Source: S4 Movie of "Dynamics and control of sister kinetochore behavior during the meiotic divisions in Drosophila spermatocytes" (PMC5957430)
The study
The authors film living Drosophila melanogaster spermatocytes in culture and track kinetochores through both meiotic divisions, in normal and genetically altered cells.

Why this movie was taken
To show how kinetochores are assigned to particular chromosomes. One spermatocyte (no mutation or drug is stated) is filmed around the metaphase-to-anaphase transition of meiosis I. Mis12-EGFP (green) marks kinetochores; His2Av-mRFP (magenta) marks chromatin. Each frame is a deconvolved maximum projection of 40 planes 300 nm apart, one stack every 10 s; scale bar 1 µm. The same short sequence is replayed and the printed clock (h:min:s) runs 0:00:00 to 0:02:10. Repeats 1-2 are unannotated. In 3-4, green lines join the two kinetochores of each bivalent, and dots give identity: X bright red, Y light red, 2 yellow, 3 blue, 4 green (bright and light). In 5-6, the euchromatic part of X is also highlighted. In 7-8, kinetochore surfaces are coloured by summed Mis12-EGFP intensity (red highest). The final part includes image rotations.

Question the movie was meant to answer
Can individual chromosomes be told apart by their kinetochore and histone signals, and by which features?

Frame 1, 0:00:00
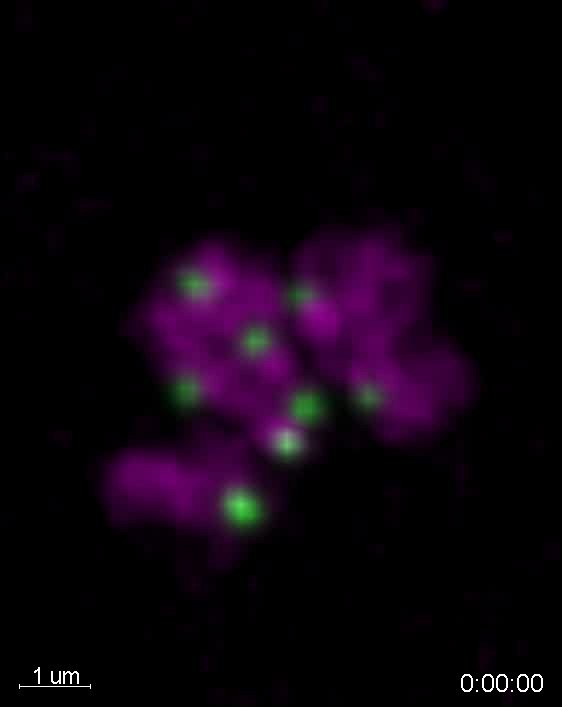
This Drosophila spermatocyte is in meiosis I, the division that separates homologous chromosomes. It carries four bivalents: the X-Y pair, the large autosomes 2 and 3, and the tiny chromosome 4. From other work, male flies make no crossovers. Dedicated conjunction proteins hold homologs together instead, X and Y pairing mainly at the rDNA (PMC9767379). The two sister kinetochores of each homolog act as one unit and attach to the same pole. Microtubules thus pull homologs apart against their linkage until separase cleaves the conjunction protein UNO and anaphase begins (PMC7529252). Mis12-EGFP reports the kinetochore's microtubule-binding scaffold, and His2Av-mRFP the chromatin. The experiment asks whether these two signals suffice to identify each chromosome.

The cell is probably still in metaphase I, since the chromatin remains in a few compact masses and has not split into two polar sets; the spindle itself is unlabelled. I count eight Mis12 foci, as expected if each homolog's sister kinetochores are too close to resolve. They already differ: one focus, beside the separate chromatin mass, is clearly the strongest, while several others are weak. Of two neighbouring foci near the centre, one has little chromatin of its own and may belong to chromosome 4; the other overlies one of the brightest histone knots in the cell, more like the pericentromeric heterochromatin of a larger chromosome. Pairings cannot yet be assigned with confidence, as depth is collapsed in the projection.

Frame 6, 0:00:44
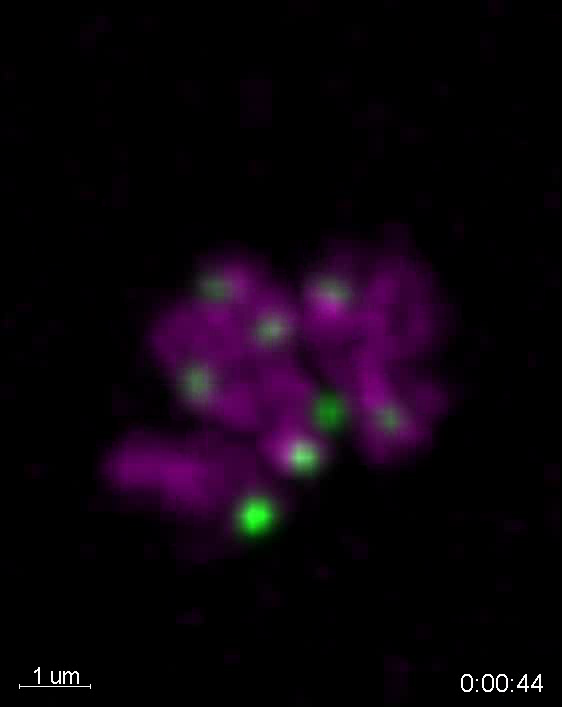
The bivalents are still held under tension, with no sign of homolog release. All eight Mis12 foci persist in much the same arrangement, and the chromatin has not split into two sets. The whole group shifts and rocks together, so most of the displacement is shared. The two neighbouring kinetochores near the centre moved closer, from about 0.5 to 0.35 µm, then apart to about 0.7 µm in projection. Nothing shows that these two are an opposed pair, and rocking in depth would produce the same change, so this is no evidence of microtubule pulling balanced by an intact linkage.

The focus beside the separate chromatin mass remains the strongest and now sits at its outer edge, so its high Mis12 signal looks like a stable trait useful for identification. The weaker foci vary more between time points, so brightness alone ranks them poorly. Compact histone knots lie beside both kinetochores of the two-focus mass as well as beside the central focus, so such knots are probably pericentromeric heterochromatin of the larger chromosomes and cannot by themselves name one.

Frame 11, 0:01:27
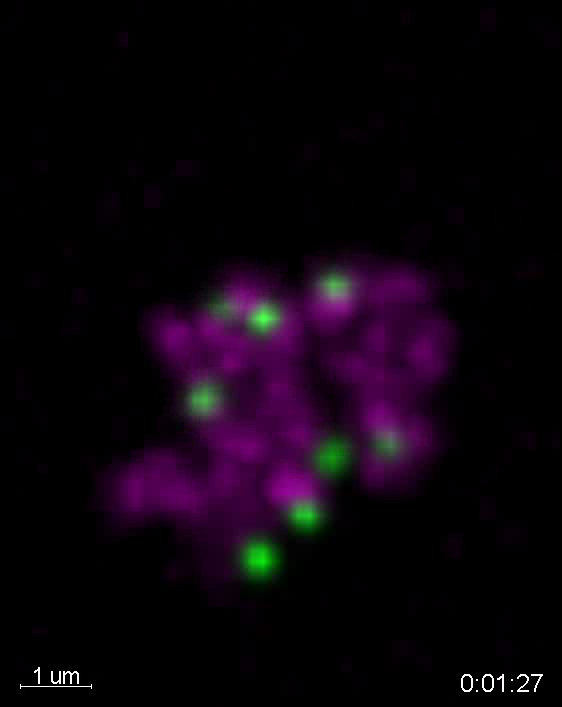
The spermatocyte is probably entering anaphase I, with homologs yielding to spindle pull as separase activity rises. The eight kinetochores now resolve into two sets of four, whose mean separation grows gradually from about 2.0 to 2.5 µm in projection, a sustained trend unlike the earlier back-and-forth. The stage is inferred: chromatin still spans the gap, so stretch of still-linked bivalents is not excluded.

The two neighbouring central kinetochores move in the same direction, so they more likely belong to different bivalents that face one pole. One now leads its dense histone knot, as expected if the kinetochore drags pericentromeric chromatin behind it. By contrast, the two kinetochores of the two-focus mass diverge, from about 1.9 to 2.3 µm, consistent with homologs of one large autosome.

The formerly dominant focus is now matched or slightly exceeded in peak brightness by one in the opposite set, although its summed signal is still about equal, so peak brightness is a less reliable identifier than I suggested.

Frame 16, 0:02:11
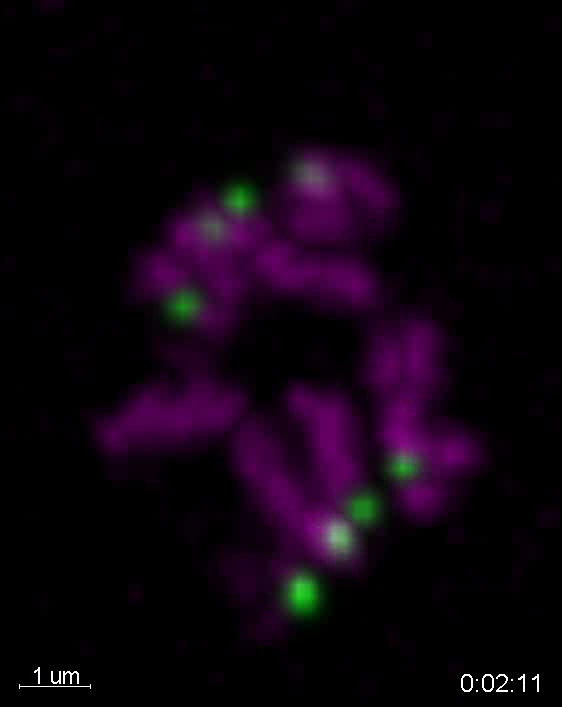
The spermatocyte is now clearly in anaphase I, so my doubt about stretched, still-linked bivalents can go. The two sets of four kinetochores separate from about 2.5 to 4.4 µm in projection, and faster as they go, from roughly 1.3 to 3.4 µm/min at one stack every 10 s. That acceleration fits linkages that first yield and then release, probably after separase has acted. Four Mis12 foci stay in each set, as expected when sister kinetochores segregate together.

Kinetochores now lead and chromosome arms trail toward the opening gap, making identity easier to read. The former two-focus mass has split, with one focus in each set, supporting a large autosome. Two arms converge on the knot-associated kinetochore, which makes it a large metacentric too. The strongest focus has only faint, diffuse chromatin beside it, so either the tiny chromosome 4 or a poorly resolved larger one, such as Y, remains possible. A rod of chromatin without its own focus lags at the side, possibly X euchromatin.

The histone knot I said trailed its kinetochore now overlaps it, perhaps through tilting, so that was weak evidence for drag.

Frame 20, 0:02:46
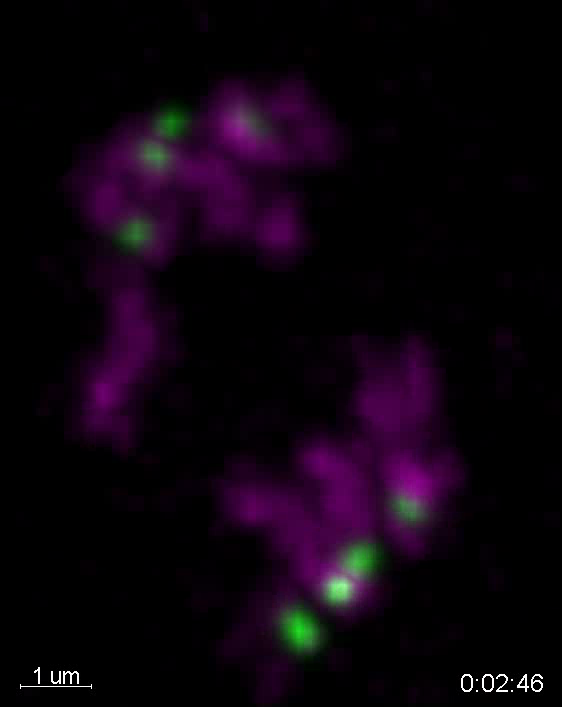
The homologs have now come fully apart: the two kinetochore sets move from about 4.4 to 6.2 µm apart in projection, and no histone-labelled bridge crosses the gap between them. The earlier acceleration does not continue. Separation averages roughly 3 to 4 µm/min, as expected if linkage resistance is gone and the spindle now sets the pace. Each set still has four Mis12 foci in nearly the same order, so sister kinetochores remain together.

The lagging rod segregates with one set, swinging from crosswise to trailing behind that set's outermost kinetochore, joined by a thin, faint neck. So it probably does have a kinetochore, and its long single arm supports X euchromatin; the neck may be X heterochromatin.

The strongest focus then fits Y better than chromosome 4. It occupies the matching edge of the opposite set, with diffuse rather than dot-like chromatin. The focus beside the knot-associated kinetochore has no arms of its own, whereas two arms meet at the knot, so that chromatin-poor neighbour is the better chromosome 4 candidate.

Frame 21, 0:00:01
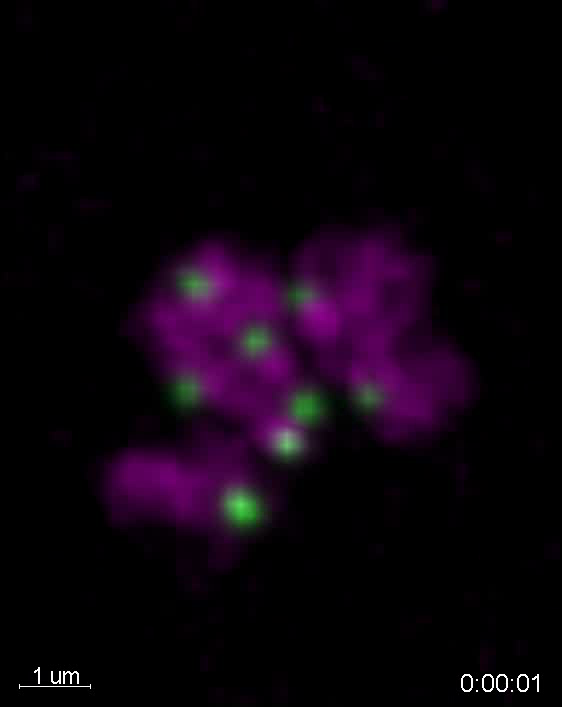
The return to one compact group is the start of a replay, since the clock has reset; the homologs have not rejoined. The spermatocyte is again in metaphase I, with all four bivalents still linked and the two future kinetochore sets about 1.8 µm apart.

Knowing the outcome makes the pairs easier to read. The separate chromatin mass is probably the rod that later followed the opposite set, so lying beside the strongest focus does not make it that chromosome's. This fits an X-Y bivalent: from other work, X and Y are joined at rDNA within centromere-proximal heterochromatin (PMC9767379), so X euchromatin, distal to the linkage, can hang well away from the X centromere and appear beside Y. How far it really lies toward Y cannot be read from one projection. The strongest focus would then be Y, and X the opposed outer kinetochore about 1.8 µm away.

The two-focus mass remains a large autosome, and so probably does the bivalent whose kinetochore carries the histone knot. The chromatin-poor neighbour, about 1.1 µm from a possible partner, fits the small chromosome 4.

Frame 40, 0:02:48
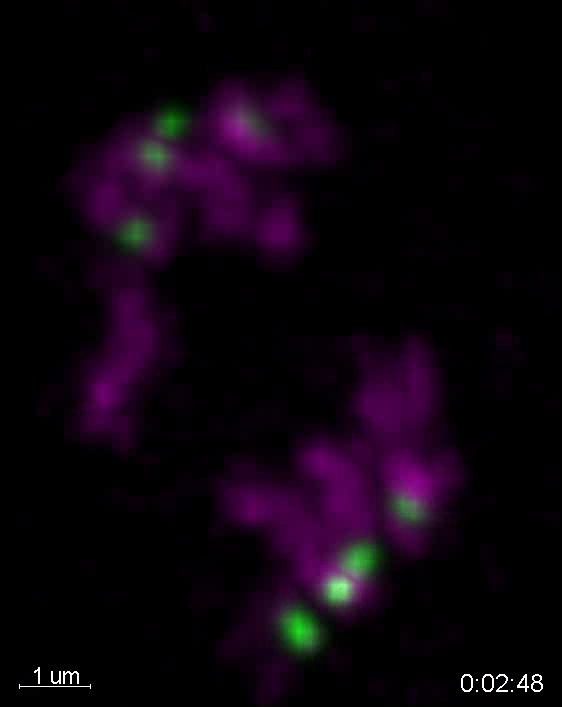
This replay favours the chromatin-poor pair as chromosome 4. After homologs release, microtubules drag each chromosome by its kinetochore, so the arms trail and expose its architecture. Two arms converge on the knot-associated kinetochore, as expected of a metacentric autosome 2 or 3. Its neighbour has no arms of its own, and neither does the proposed partner, which ends poleward of its neighbours in the opposite set.

That small pair also yields differently: its kinetochores go from about 1.0 to 2.1 µm apart between 0:27 and 1:29, while the other three pairs gain roughly 0.5-0.7 µm. Chromosome 4's linkage may loosen early, or its low mass may offer little drag, though tilt in depth could contribute.

The rod, initially beside the proposed Y in this view, again ends up trailing the opposite set, supporting X euchromatin. Autosomes 2 and 3 still cannot be told apart: both are large, and I see no distinguishing mark.

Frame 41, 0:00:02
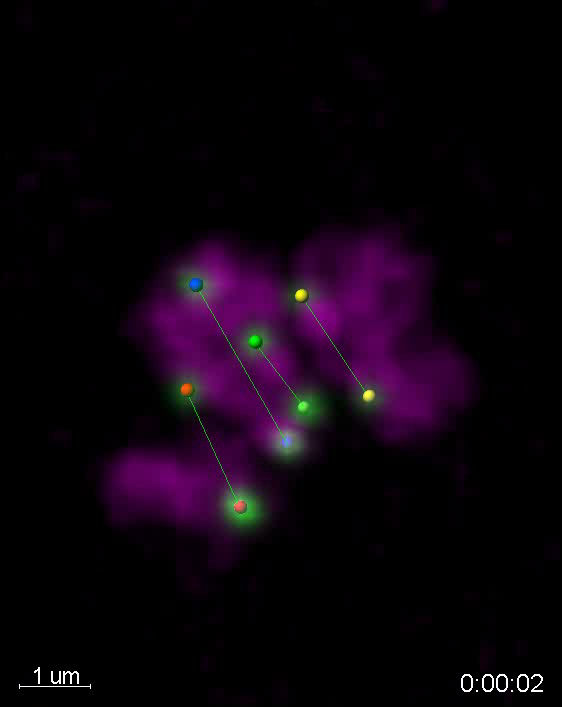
The spermatocyte is back in metaphase I as the replay restarts, with all four bivalents still linked and no new division events. The authors' overlay now pairs the kinetochores. The four axes run roughly parallel, as expected when microtubules pull homologs toward opposite poles.

Their assignments match my X-Y and chromosome 4 calls: the strongest Mis12 focus is Y, X lies opposite, and the chromatin-poor pair is chromosome 4. The two-focus mass is chromosome 2, and the knot-associated kinetochore belongs to chromosome 3. These are the authors' interpretations, though, not an independent chromosome label.

Projected spans differ: about 1.1 µm for chromosome 4, 1.7 for chromosome 2, 1.8 for X-Y and 2.5 for chromosome 3, but tilt in depth could account for much of that. From other work, chromosome 3 centromeres carry more pronounced histone-rich heterochromatin blobs than chromosome 2's in early prometaphase I (PMC9359577), a difference described as subtle. The knot on one chromosome 3 kinetochore fits, but both chromosome 2 kinetochores also have compact knots here and the other chromosome 3 kinetochore has a weaker one. Knots alone would therefore not separate 2 from 3 at this stage.

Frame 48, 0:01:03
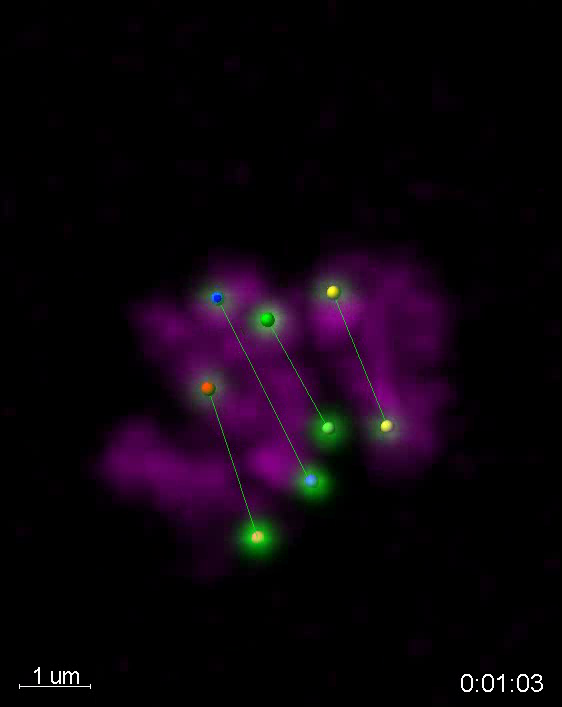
All four bivalents begin to yield at about the same time, as expected if one cell-wide trigger, probably rising separase activity, weakens every homolog linkage. Kinetochore spans hardly change until about 0:37, then lengthen together by 1:03: chromosome 3 from about 2.5 to 2.9 µm, chromosome 2 from 1.7 to 2.0, X-Y from 1.8 to 2.2 and chromosome 4 from 1.2 to 1.7. Chromatin remains joined, and the X euchromatin rod still appears beside Y in this projection, so full separation is not visible.

This weakens my suggestion that chromosome 4 loosens early. It starts with the others but stretches faster in projection, at about 1.1 versus 0.7 µm/min. Most of its extra gain comes from one kinetochore moving poleward to nearly level with its neighbours, which could reflect low drag, a more compliant linkage or tilt in depth.

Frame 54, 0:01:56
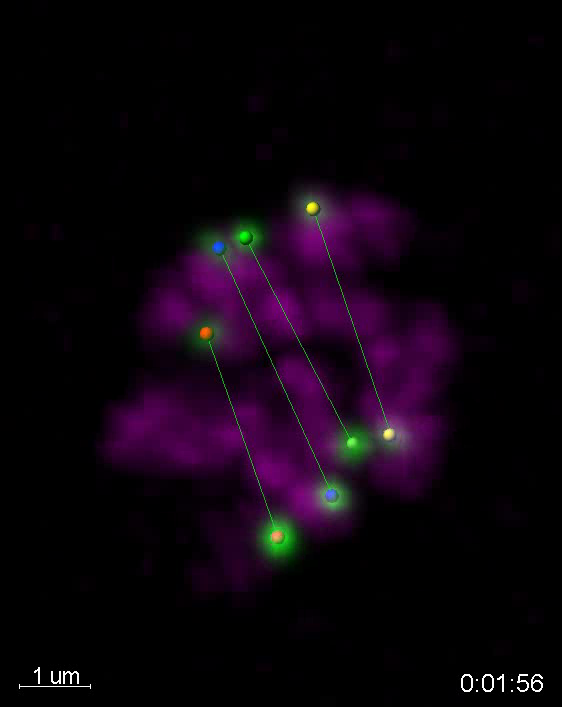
The spermatocyte passes from yielding linkages into anaphase I separation. Kinetochore spans grow by a little more with almost every stack, without a sharp switch. Overall, chromosome 4 goes from about 1.7 to 3.2 µm, chromosome 2 from 2.0 to 3.3, chromosome 3 from 2.9 to 3.8 and X-Y from 2.2 to 3.0. The chromosome 2 mass has opened by 1:47, suggesting its homologs are letting go. By 1:56 a narrow dark gap is starting along chromosome 3, while chromatin still spans X-Y.

Chromosome 2 now nearly matches chromosome 4's gain, so low mass alone is a poor explanation for fast separation; local linkage release or tilt may matter more. X-Y has become the shortest span, making span rank unreliable for identification. Y's Mis12 focus is usually the strongest, but kinetochores of chromosomes 3 or 4 match or pass its peak at some time points.

X's kinetochore pulls ahead of its euchromatin, which lags crosswise near the middle with faint chromatin between, as expected if flexible X heterochromatin is paying out. Most measured motion belongs to X's set, but whole-cell drift could create that asymmetry.

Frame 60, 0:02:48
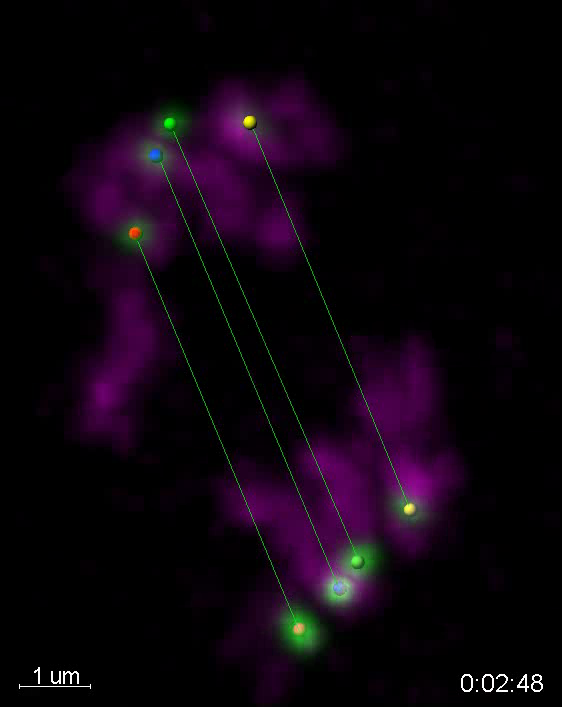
The spermatocyte completes homolog separation: all four spans lengthen, X-Y from about 3.0 to 6.0 µm, chromosome 2 from 3.3 to 5.8, chromosome 3 from 3.8 to 6.5 and chromosome 4 from 3.2 to 6.6. No histone-labelled bridge remains. One displayed image is a repeat, so the halt between 2:31 and 2:40 is not real. Counting stacks at 10 s each, mean projected separation is about 3.6 µm/min before 2:22 and 3.2 afterwards, so the pace hardly drops and I see no clear sign of recoil after release; steady spindle movement fits.

Both sets now move outward, X's by about 1.6 µm and Y's by 1.3, so the earlier one-sided motion was not lasting.

X's kinetochore draws its euchromatin with it. A faint neck becomes visible by 2:13, and the rod's inner end turns poleward first until it trails almost along the axis. That is how a long arm towed through flexible heterochromatin should behave, making it X's clearest identifying feature. Chromosome 2 is now the shortest span, so span rank fails again.

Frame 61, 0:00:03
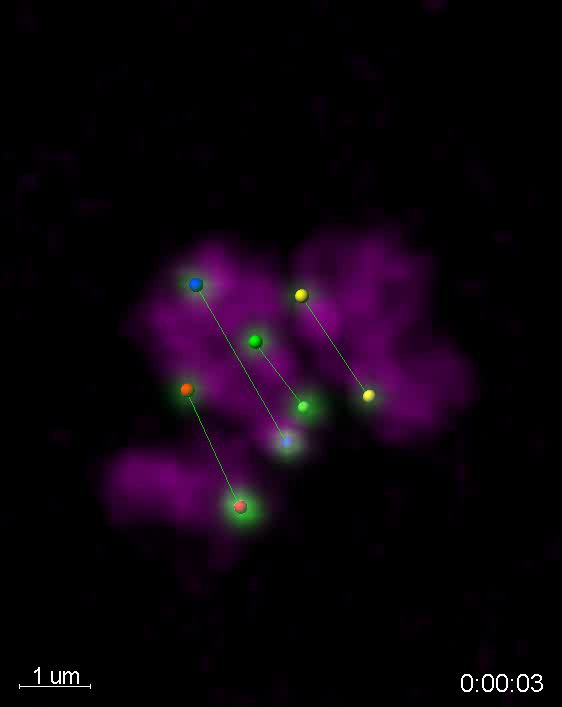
The spermatocyte is back in metaphase I because the replay has restarted, so no new division event occurs. All four bivalents are again linked, with the same projected spans as before: about 1.1 µm for chromosome 4, 1.7 for chromosome 2, 1.8 for X-Y and 2.5 for chromosome 3. The X euchromatin again appears beside Y in this projection.

Comparing the two stages shows how released homologs line up. The bivalent axes differ by about 12° in metaphase but by only about 1° in late anaphase, as expected when both kinetochore sets travel toward common poles, although lengthening alone would shrink any sideways offset. The bivalents keep their side-by-side order in this view.

Y's strong Mis12 signal needs a caveat: chromosomes 3 and 4 also look brighter on the Y-facing side. Some of the difference may therefore reflect imaging depth rather than a property of Y, and the spheres hide the foci's centres.

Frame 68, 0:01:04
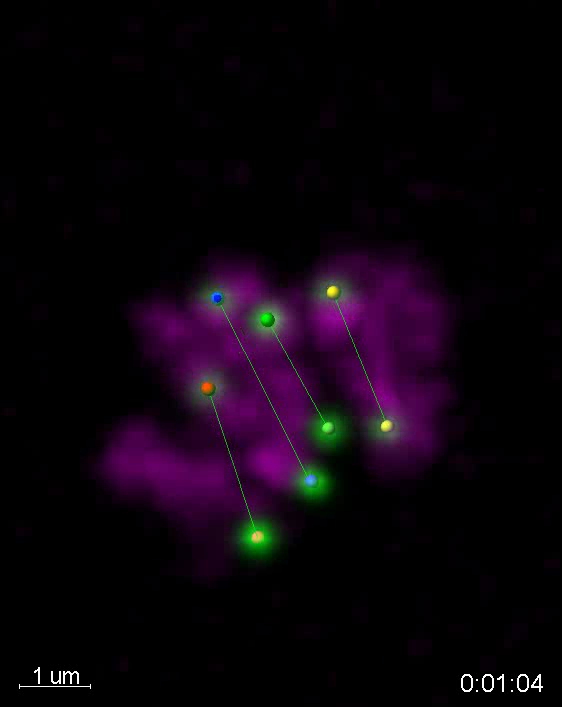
The homolog linkages begin to yield in this replay too, but first the whole set of bivalents rocks. Between 0:03 and 0:20 all four axes swing the same way, by about 11° on average, then swing partly back by 0:46 while the spans barely lengthen before 0:38. This shared motion probably comes from the spindle or cell turning, not from kinetochores correcting their attachments.

From 0:38 to 1:04, chromosomes 2, 3 and X-Y each gain about 0.35 µm, although their starting spans range from 1.7 to 2.5 µm. Uniformly elastic bivalents would lengthen in proportion, so a common spindle-set pull on weakening linkages may fit better. Chromosome 4 gains about 0.55 µm.

The axes still differ by about 11°, so the close alignment I described develops later, during separation. Chromosome 3's histone knot alternately overlaps and trails its kinetochore, so it still gives no clear sign of drag.

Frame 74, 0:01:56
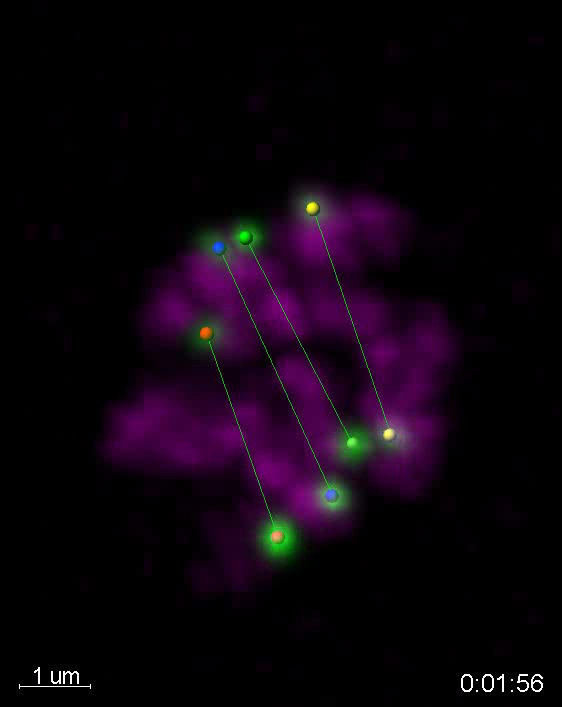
The homologs go from yielding to opening, gaining speed progressively as their linkages fail. Mean kinetochore span rises from about 2.2 to 3.35 µm, with larger gains in the later stacks; 1:30 and 1:39 show the same image, so the apparent pause there is not real. Progressive loss of linkages after separase activation would fit, though tilt still affects the spans.

Chromosomes 4 and 2 gain most, about 1.5 and 1.3 µm, against 0.9 for chromosome 3 and 0.8 for X-Y. Nearly all this excess comes from X's set: there, kinetochores 2 and 4 advance about 1.2 µm, while 3 and X advance 0.65-0.7. Shared drift cannot explain that difference. Chromosomes 3 and X may be held back by chromatin still linking them to their partners, but rotation of the group in depth could also do it.

Chromosome 2 has visibly opened, and a dark gap now interrupts the chromatin column along chromosome 3, so it is probably releasing too. The axes still differ by about 9°, so close alignment comes later still.

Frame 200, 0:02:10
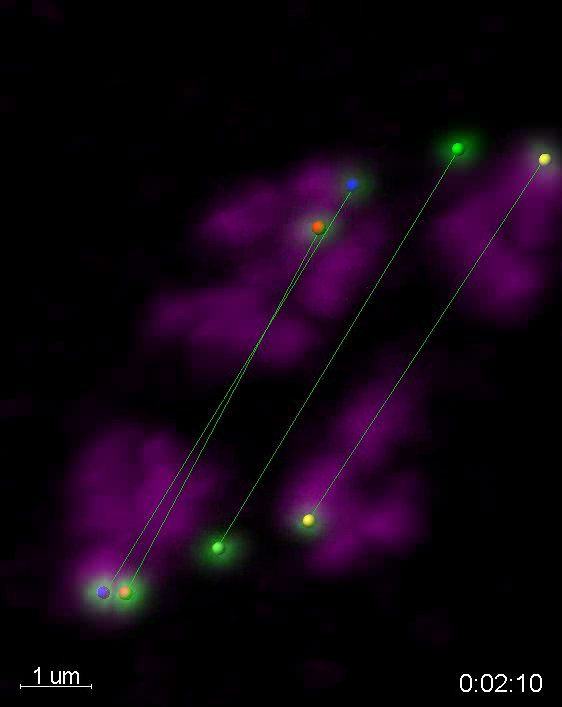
The homologs finish separating: by 2:10 a chromatin-free gap divides the two sets of four kinetochores, where chromatin had still nearly met at 1:56. This fits complete loss of homolog linkage, with spindle forces moving intact sister pairs poleward. The replays before the rotation add identity. From 1:51-1:58 the authors outline the trailing rod as X euchromatin. Y has the highest summed Mis12 at every time shown, while the Y-facing kinetochore of chromosome 3, and often of 4, ranks next. Chromosome 2 shows no steady bias toward Y's side.

While the clock reads 2:10 one last step raises the mean span from about 4.1 to 4.8 µm. The further rise to 6.2 µm is rotation alone, so the true separation is at least 6.2 µm. The spindle axis lies roughly 50° out of plane in the original view, so my projected rates are too low and bivalent rankings and hold-back of 3 and X were overconfident.

X-Y stands apart in one view but overlaps chromosome 3 in another. In the rotated 1:50 view the X euchromatin lies level with X's kinetochore, so its closeness to Y was partly projection. Both chromosome 4 kinetochores end almost bare of chromatin, as expected for a tiny chromosome.

